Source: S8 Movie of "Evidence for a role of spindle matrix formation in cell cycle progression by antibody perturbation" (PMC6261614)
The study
The authors film fluorescently tagged proteins in living syncytial Drosophila embryos, in which many nuclei share one cytoplasm. They ask how the spindle matrix, an assembly of proteins around the spindle, relates to cell cycle regulators. They compare untreated embryos with embryos injected with colchicine, which depolymerises microtubules, or with the monoclonal antibody 6H11 against the spindle matrix protein Chromator.

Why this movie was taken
It is the antibody condition for Cyclin B, a mitotic cyclin. The embryo expresses Cyclin-B-GFP (green) and the histone H2Av-RFP (red, chromatin). The antibody was injected at interphase before an earlier mitosis; filming starts about 2 min after that cycle was completed. Confocal time-lapse covering 15 min 48 s, with about 156 distinct frames (roughly 6 s apart, calculated). The three panels show the same field: merge on the left, green alone in the middle, red alone on the right. No clock or scale bar is visible.

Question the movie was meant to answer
In an embryo injected with the Chromator antibody, where is Cyclin B, and how do its level and distribution and the chromatin change over time?

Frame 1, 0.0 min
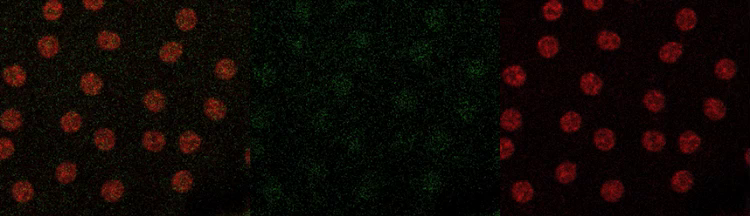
The surface of this syncytial Drosophila embryo holds many nuclei in one shared cytoplasm, dividing nearly in step through rapid S and M phases, without full gap phases in the early cycles. Cyclin B activates Cdk1 to drive chromosome condensation, nuclear envelope breakdown and spindle assembly; its destruction through APC/C then permits mitotic exit. In the untreated Cyclin B embryo of the same study, the protein is already somewhat nuclear before chromatin condenses, concentrates there as mitosis approaches, moves onto the spindle and disappears as chromosomes separate. Chromator belongs to the proposed spindle matrix, which may help hold such regulators near the chromosomes. The 6H11 antibody, already present through the preceding mitosis, tests whether interfering with Chromator alters where Cyclin B gathers and whether the nuclei can cycle.

The nuclei are now in interphase, shortly after that division: H2Av-RFP fills separate, rounded nuclei with mottled, decondensed chromatin, and none contains condensed chromosomes or a metaphase plate. Cyclin-B-GFP is low throughout, as expected if the last mitosis cleared it and synthesis has only begun to replace it. Its faint patches coincide with the nuclei and, averaged over many of them, stand clearly above the cytoplasm, so Cyclin B is already enriched in nuclei. One frame cannot show whether the antibody has changed this distribution or whether these nuclei can re-enter mitosis.

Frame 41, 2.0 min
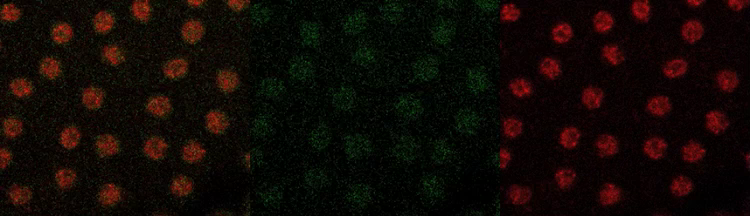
The nuclei are probably moving from interphase towards prophase, with Cyclin B building up around their chromatin. Cyclin-B-GFP rises gradually over the two minutes, from faint to a distinct patch at nearly every nucleus, while the cytoplasm between them stays dim. That strengthens the nuclear enrichment already present at the start. New synthesis probably supplies the protein, with import or retention concentrating it. The near-uniform rise suggests that the nuclei are responding together to the shared cytoplasm.

The H2Av-RFP-marked chromatin becomes coarser and its outline less smooth, consistent with early condensation, which Cyclin B–Cdk1 promotes. By the end, Cyclin B extends slightly beyond the chromatin as a faint rim, so it is not simply bound to DNA: it probably fills nucleoplasm left as chromatin compacts, or gathers just outside the nucleus. Without an envelope marker, these cannot be separated. The antibody has therefore not prevented Cyclin B from accumulating at nuclei so far.

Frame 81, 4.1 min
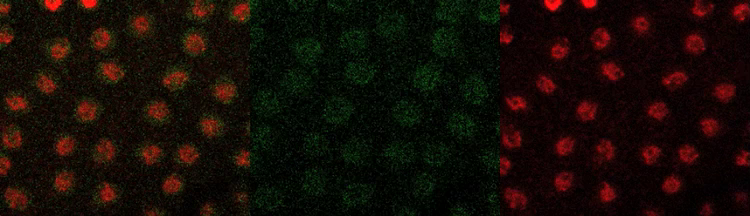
The chromatin is compacting within a broader Cyclin B domain, so these nuclei look further into a prophase-like state. H2Av-RFP draws into smaller, more irregular masses, several with a dark centre, and no metaphase plate or separating chromosomes appear. Cyclin-B-GFP is only modestly brighter than before but now reaches clearly past the chromatin, forming a wide, diffuse halo that is lopsided around some nuclei. Most of the change is therefore in the space Cyclin B occupies relative to the DNA. The halo shows no spindle shape, but the signal is too noisy to rule one out.

Cyclin B–Cdk1 probably drives the compaction, leaving Cyclin B in the surrounding nuclear or perinuclear space. Whether the envelope is still closed remains unresolved.

Two much brighter H2Av masses enter from the edge as neighbouring nuclei drift inward. They are probably densely compacted, abnormal nuclei, but the antibody cannot be identified as the cause from this movie alone.

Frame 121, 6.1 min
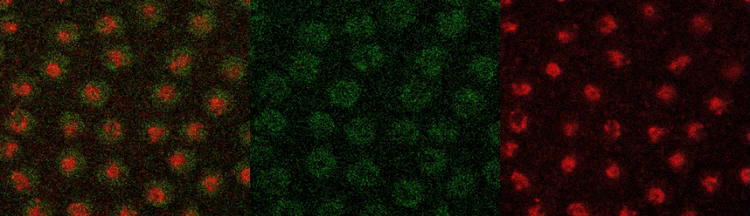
The nuclei are still loading Cyclin B while their chromatin compacts further, but they show no sign of building a metaphase. H2Av-RFP shrinks gradually into small, uneven clumps; some become notched or C-shaped, others hollow, and none lines up as a plate or separates. Cyclin-B-GFP rises by about a third above the cytoplasm over the same two minutes, in a broad, rounded domain around each clump. Over the chromatin it is now only about three-quarters as strong as around it, giving a ring-like pattern clearest just before the end.

Cyclin B therefore mostly occupies the space around the DNA. The round outline suggests a nuclear volume that persists as chromatin withdraws from its edge, though a perinuclear pool remains possible. Cyclin B–Cdk1 activity probably drives the compaction, and the absence of a fall in signal argues against broad Cyclin B destruction so far. In the untreated embryo of this study, prophase chromatin also becomes small, uneven and off-centre inside a round Cyclin B domain, so clump shape alone does not show disorganised condensation. There, however, Cyclin B stays about as strong over the chromatin as beside it, so its growing deficit over these clumps is the more unusual feature.

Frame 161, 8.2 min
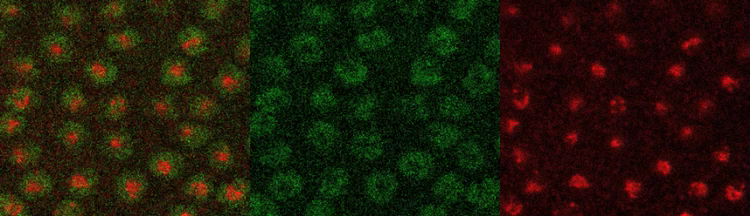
The nuclei remain in a prophase-like state, still gathering Cyclin B without forming a metaphase figure. Cyclin-B-GFP keeps rising gradually, by about 40% above the cytoplasm over two minutes, with no sudden influx or loss, and a ring is now visible in many nuclei. Continued synthesis and local retention probably outweigh destruction, so there is no sign of the broad APC/C-driven loss that would accompany mitotic exit. The cytoplasm between the nuclei also brightens, so the nuclei are not simply draining Cyclin B from it, though general haze may contribute.

The H2Av-RFP masses look smaller against one side of the Cyclin B domain, and one nucleus keeps separate fragments around a hollow centre. Yet many clumps do not brighten as they shrink, and some dim. Condensation alone should concentrate histone, so much of this apparent shrinkage is probably nuclei slipping out of the focal plane, not a further collapse. Cyclin B's relative deficit over the chromatin stays about the same, which agrees with that reading.

Cyclin B still does not follow the chromatin, which favours retention in a surrounding compartment, though an envelope or perinuclear pool would look similar. No nucleus has yet begun to align chromosomes, and the movie cannot say whether the antibody is the reason.

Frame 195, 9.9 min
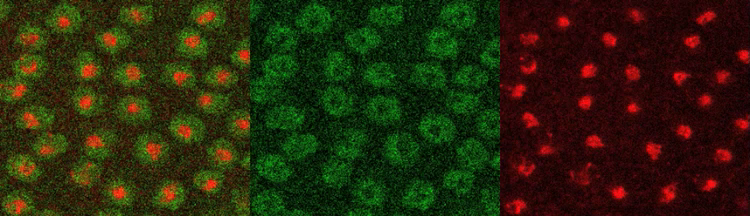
The nuclei appear stalled: they hold Cyclin B around condensed chromatin but neither align chromosomes nor exit mitosis. The H2Av-RFP clumps regain size and brightness together within the first 15 seconds, as a return to focus would produce, and then keep much the same notched, triangular or C-shaped outlines while tightening only slightly. The main compaction has therefore slowed. One nucleus instead contains faint, spread-out chromatin strands, so the state varies between neighbours. No plate or separating chromosomes form.

Cyclin-B-GFP continues to rise, by about 30% above the cytoplasm, and its ring, dimmer over the chromatin, is now obvious in most nuclei. Its steady, rounded outline fits retention in a persistent nuclear compartment, though a perinuclear pool remains possible. Accumulation without loss suggests that APC/C has not triggered broad destruction; Cyclin B presence alone therefore seems insufficient to carry these nuclei into a normal mitosis. In the untreated embryo of this study, nuclei with similarly compacted chromatin build Cyclin B-rich spindles within about a minute, a step not seen here. Chromator interference is a plausible cause, untested here.

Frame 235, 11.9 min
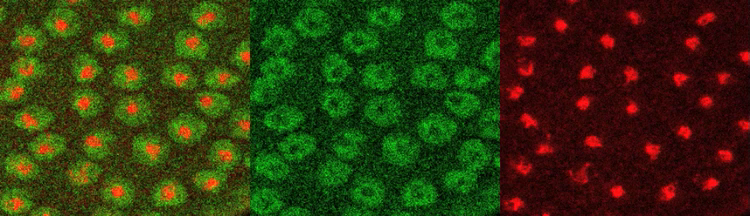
The nuclei remain stalled, adding Cyclin B to the same surrounding compartment while their chromatin hardly changes. Cyclin-B-GFP rises at a similar pace through both minutes, by about 30% above the cytoplasm, and nearly every nucleus now shows a sharper ring: over the chromatin the signal is little more than half that around it. These rings keep their round or oval outlines and have not turned into spindles. That strengthens the case for a persisting nuclear boundary or local retention, with supply still exceeding destruction. There is no synchronous loss of Cyclin B to suggest mitotic exit.

The cytoplasm brightens as well, in both markers. Unused H2Av-RFP builds up beneath the surface of interphase-arrested embryos, probably because translation continues without new DNA to bind (PMC7608951), so ongoing synthesis could explain this, but general background haze could too.

The H2Av-RFP clumps keep their triangular, notched or C-shaped forms; a brief dimming and recovery is focal drift. No individual chromosomes or plates appear. Their roughly twofold compaction since the start is close to that of untreated prophase nuclei, so ordinary mitotic condensation explains it without a separate antibody-induced collapse. Cyclin B abundance still does not report kinase activity.

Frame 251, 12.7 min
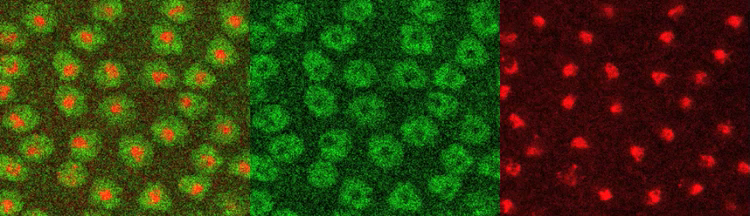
The nuclei remain arrested with Cyclin B around them and still accumulating. Cyclin-B-GFP gains roughly another 8% above the cytoplasm in under a minute, a continuation of the earlier climb, and many nuclei keep a ring that is dimmer over the chromatin. The H2Av-RFP clumps hold their triangular or compact forms, and the one nucleus with spread-out chromatin stays diffuse. Cyclin B is therefore not being broadly destroyed.

The nuclei also change position. They travel together in one direction, but those on one side of the field move roughly two to three times as far as those on the other, and their spacing widens slightly along one axis while narrowing along the other. Simple stage drift would shift all nuclei equally, so the shared cytoplasm or cortex is probably flowing or deforming, although a rolling embryo could contribute. Each Cyclin B domain travels with its own off-centre chromatin clump without smearing out, which modestly favours a bounded or anchored nuclear pool, though surrounding cytoplasm could be carried along too.

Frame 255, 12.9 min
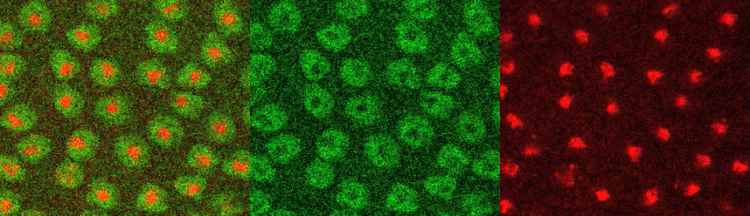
The nuclei stay arrested, with no step towards alignment or mitotic exit over these roughly 12 seconds. Cyclin-B-GFP edges up by a few per cent, on the same slow climb as before, and still surrounds compact H2Av-RFP clumps. A hole in the ring became clearer in one central nucleus, but this is as likely to be a slight focal change as redistribution. Nothing suggests that accumulation has stopped.

The nuclei keep drifting the same way, again unevenly: those nearer one edge move about twice as far as those at the opposite edge, so flow or deformation of the shared cytoplasm or cortex probably continues. A few Cyclin B domains look more tapered or stretched as they move, yet each keeps its own chromatin and no Cyclin B visibly spills between neighbours. This suggests that the surrounding pool is deformable but locally held, either by a compliant nuclear envelope or by a retaining matrix; the movie does not distinguish them.

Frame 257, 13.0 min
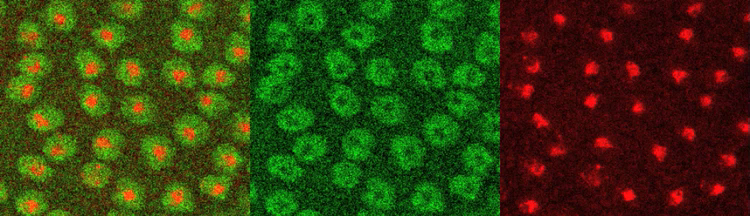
The nuclei remain arrested, with no biological transition in this single step of about 6 seconds. Cyclin-B-GFP keeps its rings around compact, off-centre H2Av-RFP clumps, and the one nucleus with diffuse chromatin stays diffuse. Slightly softer ring centres at the end are within single-frame noise.

The whole population jumps sideways by nearly the same distance, against the direction of the preceding drift and with almost no change in spacing between neighbours, so the sample or stage was almost certainly shifted rather than the cytoplasm flowing. This uniform jump is a useful contrast: the drift before it moved nuclei by unequal distances, which a simple stage shift does not do.

The shift brings more complete nuclei into view at one edge. They show the same Cyclin B halo around condensed, partly fragmented chromatin, so the stalled state extends slightly beyond the nuclei followed so far.

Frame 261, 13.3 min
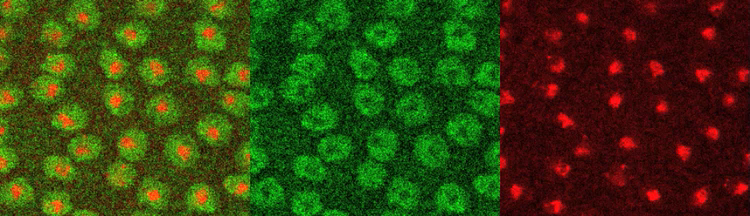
The nuclei stay arrested over these roughly 12 seconds, with no alignment, chromosome separation or loss of Cyclin B. Cyclin-B-GFP keeps its level, and the triangular, notched and C-shaped H2Av-RFP clumps hold their forms and off-centre positions. The slightly softer rings at the end are within noise.

One neighbour comparison is useful. The nucleus with faint, spread-out chromatin carries Cyclin B as a nearly even disc, whereas nuclei with compact clumps tend to be dimmer where the clump sits. This fits dense chromatin simply excluding Cyclin B from its volume, rather than Cyclin B actively assembling into a ring, although an optical section away from that nucleus's middle could look the same.

The population again jumps sideways in one step with its spacing preserved, so this is sample or stage movement. It reveals further nuclei with compact chromatin inside Cyclin B halos, so the stalled state is shared across a wider patch of the embryo.

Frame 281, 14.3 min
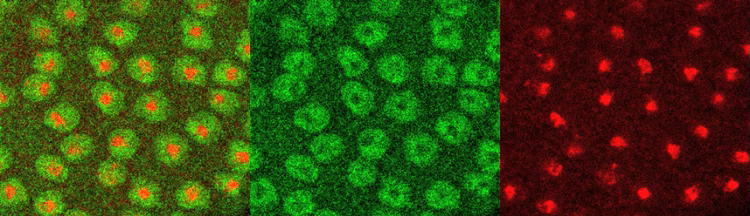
The nuclei stay stalled for this minute, adding to their Cyclin B without aligning chromosomes or exiting mitosis. Cyclin-B-GFP rises by about 8% above the cytoplasm, while the dim ring centres sharpen and soften between frames. The H2Av-RFP clumps keep their individual forms: one notched clump retains its short tail, and the diffuse nucleus stays diffuse. This stability suggests a settled, condensed state rather than condensation moving towards metaphase, even though Cyclin B supply still exceeds its loss.

About 16 minutes have now passed since the last division. Untreated cycles 10–12 usually take around 9–14 minutes, but cycle 13 takes about 20, so the elapsed time alone cannot prove arrest when the cycle is unknown. A comparison within the study is stronger: untreated nuclei filmed from a similarly round, decondensed start formed spindles in about 6 minutes and began anaphase by about 9, whereas these have held compact chromatin in round Cyclin B domains for several minutes without a spindle. Their cycle may differ, so this supports a stall without fixing its length.

The nuclei drift steadily, those near one edge going about half as far again as those opposite. The fitted movement is not a pure rotation of the patch, so mild flow or deformation of the surface remains possible.

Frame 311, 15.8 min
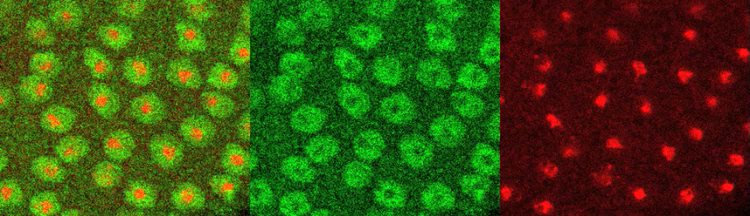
The nuclei end the movie still stalled, holding and slowly adding Cyclin B around condensed chromatin without dividing. Over this last minute and a half, Cyclin-B-GFP gains about another 9% above the cytoplasm and keeps its rounded domains. The triangular and off-centre H2Av-RFP clumps persist, and the diffuse nucleus stays diffuse. A slow, small drift carries each domain along with its chromatin.

About 18 minutes after the last division, Cyclin B has not reached a plateau: supply still exceeds loss. The nuclei can therefore gather Cyclin B with the Chromator antibody present, but have shown no spindle-shaped Cyclin B, chromosome alignment or synchronous Cyclin B loss. In the untreated embryo of this study, all three follow soon after the chromatin reaches a comparable size.

Condensed chromatin inside a wide, round Cyclin B domain resembles untreated nuclei just before envelope breakdown, so a stall there fits best. In another embryo of the study given the same antibody, nuclei keep a Ran-marked rim and exclude tubulin from about 18 minutes to the film's end at 41 minutes, which makes a persisting envelope likely here too. Chromator may be needed to turn this Cyclin B pool into mitotic entry, but antibody specificity is not tested by this movie.

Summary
These nuclei share one cytoplasm and normally cycle nearly in step: Cyclin B builds up, activates Cdk1 to drive mitosis, and is then destroyed. Here they accumulated Cyclin B but never completed the next step.

At 0 min, about 2 min after the last division, H2Av filled round interphase nuclei and Cyclin-B-GFP was low but already enriched in them. From 2 to 4 min, Cyclin B spread beyond the chromatin as it grew coarse and drew inward. By 6.1 min the chromatin had condensed into small, irregular, often off-centre clumps inside a wider, rounded Cyclin B domain. By 11.9 min most domains were rings, dimmer over the chromatin. Cyclin B kept rising to the end at 15.8 min, while the nuclei stayed stalled without metaphase plates, chromosome separation or synchronous Cyclin B loss.

The compaction and the wide round domains resemble untreated nuclei just before envelope breakdown, so the stall is probably there. No envelope marker proves this here, but in a companion embryo with the same antibody, nuclei keep a Ran rim and exclude tubulin to the film's end at 41 min.

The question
The movie answers this well for location and timing. With the antibody present, Cyclin B begins as faint nuclear patches (0 min), becomes a broad domain around shrinking chromatin (6.1 min), forms clear rings (11.9 min), and continues to rise without broad loss (13.0 and 15.8 min). Its excess over the cytoplasm grows about sixfold overall, and the cytoplasmic signal rises too. Chromatin changes from round and evenly filled to compact and irregular, then tightens only slowly.

The antibody therefore did not prevent Cyclin B from accumulating at nuclei, but these nuclei did not visibly divide within about 18 min of the last mitosis. The study's untreated Cyclin B embryo, starting from similar nuclei, built spindles in about 6 min and lost Cyclin B as chromosomes separated from about 9 min; its cycle may differ. The movie cannot show that Chromator interference caused the stall, whether Cdk1 is active, or whether the level is normal; a control-antibody Cyclin B embryo is needed.

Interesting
1. Cyclin B becomes depleted over the chromatin: by 11.9 min it is little more than half as strong there as around it, whereas untreated prophase nuclei stay near equal. One nucleus with diffuse chromatin has an even Cyclin B disc (9.9–15.8 min). Dense chromatin may exclude Cyclin B, or fail to bind it. I am fairly confident of the pattern, less of the comparison, because optical conditions differ; z-stacks with an inert nuclear GFP would test it.

2. The nuclei moved closer together without dividing. Between 0 and 6.1 min, recognisable neighbours converged by about a fifth along one axis, and others entered the field. The cortex may contract, or injection may cause flow. I am fairly confident of the crowding but not its cause; a myosin marker, wider-field imaging and buffer-injected embryos would help.

3. The cytoplasm brightens in both markers throughout most of the movie. Interphase-arrested embryos accumulate H2Av-RFP beneath the surface, probably from continued translation (PMC7608951), so synthesis may be outrunning use here. Background haze is an alternative, and confidence is low; imaging an unlabelled injected embryo with the same settings would test it.

